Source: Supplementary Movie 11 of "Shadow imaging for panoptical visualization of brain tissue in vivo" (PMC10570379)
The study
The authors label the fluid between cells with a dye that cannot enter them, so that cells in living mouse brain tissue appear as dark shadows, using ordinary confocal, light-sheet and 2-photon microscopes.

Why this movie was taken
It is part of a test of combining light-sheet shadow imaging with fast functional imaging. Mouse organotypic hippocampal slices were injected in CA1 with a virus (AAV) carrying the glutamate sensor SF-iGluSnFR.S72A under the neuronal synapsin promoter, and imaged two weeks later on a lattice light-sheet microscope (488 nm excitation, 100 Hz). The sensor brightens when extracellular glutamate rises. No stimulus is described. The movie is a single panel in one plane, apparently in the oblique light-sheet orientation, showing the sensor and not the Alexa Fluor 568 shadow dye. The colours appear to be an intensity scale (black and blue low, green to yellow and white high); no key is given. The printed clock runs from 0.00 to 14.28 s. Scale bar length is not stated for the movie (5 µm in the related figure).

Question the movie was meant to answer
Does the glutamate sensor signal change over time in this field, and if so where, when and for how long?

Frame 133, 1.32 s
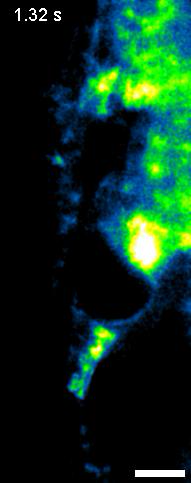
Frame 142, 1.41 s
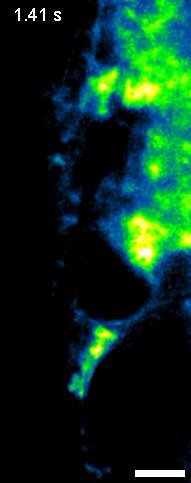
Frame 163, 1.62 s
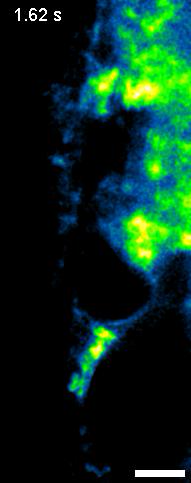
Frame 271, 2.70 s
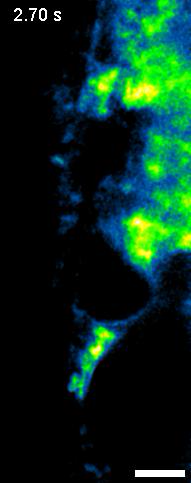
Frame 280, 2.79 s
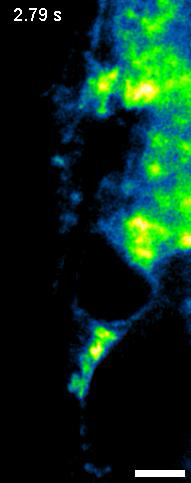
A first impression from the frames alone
One micrometre-scale hot spot fires twice in a field of otherwise silent sensor-rich neuropil. Seen: both large responses (1.32 s and 5.94 s) occur in the same patch, with centres within about 0.1 to 0.2 µm if the bar is 5 µm. No other dense patch gives a comparable response in 14.28 s. Inference: if large events were equally likely at several comparable patches, two at one site would suggest an unusually active terminal or cluster rather than uniform spontaneous release. The roughly 2.6 µm saturated core also looks large for a single vesicle, favouring multivesicular or multi-bouton release, although the display ceiling, blur and dense resting sensor enlarge it. Two events cannot establish a rate.

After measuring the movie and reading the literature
One tiny brain-tissue spot releases glutamate twice
In one 14-second recording of a brain slice, both of the two large glutamate bursts came from the same spot 2 to 3 micrometres wide, which the source paper already plots; smaller releases elsewhere would mostly have gone unseen.

The tests that would make this a true hot spot cannot be run: no blocker, no presynaptic marker, no raw data and no second glutamate recording are available. What can be said is that 2 of 2 large glutamate events in one movie came from one patch of neuropil beside a dark cell body.

At 1.32 s the patch brightens within one 30 ms step and decays with a time constant near 0.11 s. The second event starts earlier than the reader said: it ramps from about 5.85 s, jumps at 5.94 s, peaks again at 6.03 to 6.09 s and decays. The main events share a centre within 0.1 µm. In a field-wide search they score 33 and 20 noise units; the next peak outside is 7.2, probably the fringe of the first event.

Several measurements narrow the claim. 'Silent' holds only for events of this size: large strong artificial events were always found, but those under 1 µm wide were mostly missed. Weak positive candidates outnumber negative ones, so small releases may be present; published spontaneous rates near 0.016 Hz per bouton would predict some. A dim spot at the right edge, about 4 µm away, rises with both events, which may be spread or a wider source. The display ceiling flattens the centre, so the 3 µm width at the peaks is too large; less clipped frames give 2.0 to 2.8 µm.

I favour release of several vesicles from one bouton or a small group, the second time as a brief train or asynchronous burst. This is inference. The sensor has low affinity and a single vesicle should be sensed over a fraction of a micrometre only, but diffusion and dense sensor widen and slow signals, so vesicles cannot be counted. Several axons firing together or an astrocytic source remain possible. A chance repeat is roughly 4 to 7% under uniform odds, calculated after seeing the data, and two responses to one axon's firing would not be independent.

The paper already shows the core result. Fig. 3f,g boxes this patch and plots both transients, the second double-peaked, beside a flat trace from the other bright patch; the text calls them spontaneous glutamate signals. What I add is measurement only, plus an apparent labelling error: against the movie clock the '100 ms' bar spans about 0.9 s (inference). Repeated localised and multivesicular release at hippocampal boutons is well known, so interest is low.

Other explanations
1. Synchronous release from several axons, or local network activity: about 18%. For: about one excitatory synapse per cubic micrometre; repetitive glutamate transients with bursts in organotypic CA1, though field-wide and in Rett or agonist-treated slices; the right-edge spot rises with both events. Against: one common centre, no large response in other dense patches.
2. Two single-vesicle releases at one bouton: about 8%. For: spontaneous release is common, 0.011 to 0.016 Hz per bouton. Against: size on a low-affinity sensor and a multi-peak second event. At 0.016 Hz one bouton gives 0.23 events in 14.28 s (inference).
3. Astrocytic hot-spot release: about 8%. For: repeatable subsecond hot spots exist in hippocampus. Against: those were drug-evoked, in the dentate gyrus, with the sensor on astrocytes. No test here excludes it.
4. Artefact (flicker, drift, focus, display): about 6%. Against: no matching change in other dense patches, stable centroid, return to baseline, and the same two peaks in the authors' trace.
Null for 'hot spot': release is equally likely at comparable patches and landed twice here by chance; not excluded.

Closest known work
Nearest: PMC10570379 (source, passages opened), same recording and same two transients in Fig. 3f,g. Left as new: only measurements (centre, width, early ramp, detection limit) and the suspected bar error.
PMC9576736 (passages opened): iGluSnFR at organotypic Schaffer boutons, stable release site, multivesicular in high calcium. Differs: evoked, transfected single cell.
PMC10230035 (passages opened): same sensor, uni- and multivesicular release at heterogeneous boutons. Differs: autaptic culture, sensor on astrocytes, evoked.
PMC6558140 (passages opened): giant mossy fibre boutons with several release sites, some spontaneous. Differs: CA3, evoked trains.
PMC9206079, PMC9129874 (passages opened): spontaneous release about 0.01 to 0.02 Hz per bouton. Differs: culture, single quanta.
PMC10250197, PMC7255799 (passages opened): signal extent; sensor buffering slows decay from tens of ms to over 100 ms.
PMC10550825 (passages opened): drug-evoked astrocytic hot spots. PMC6199391 (passages opened): field-wide repetitive transients in organotypic CA1.

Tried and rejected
Search for hidden events at 1, 3 and 9 frame smoothing: candidates at 9.42, 13.05 and 3.5 s are far below the patch; the first two reach only 3.2 and 3.5 SD in ROI traces, but positive candidates outnumber negative ones, so weak events are not ruled out. Flicker or drift: other ROIs show slow swings of roughly 5 to 10% and no large jump, except the dim right-edge spot that rises with both events. Source shift: none above 0.1 to 0.2 µm. Saturation as sole cause of the width: rejected, because less clipped frames still give 2.0 to 2.8 µm, but it does inflate the peak widths. GCaMP movie as control: detector hits at the field margin on a falling baseline with one whole-field drop; not used. Searches for glutamate 'plume' papers: no direct match. Could not be run: TTX, presynaptic marker, raw dF/F, second glutamate recording, the frames between the kept ones.

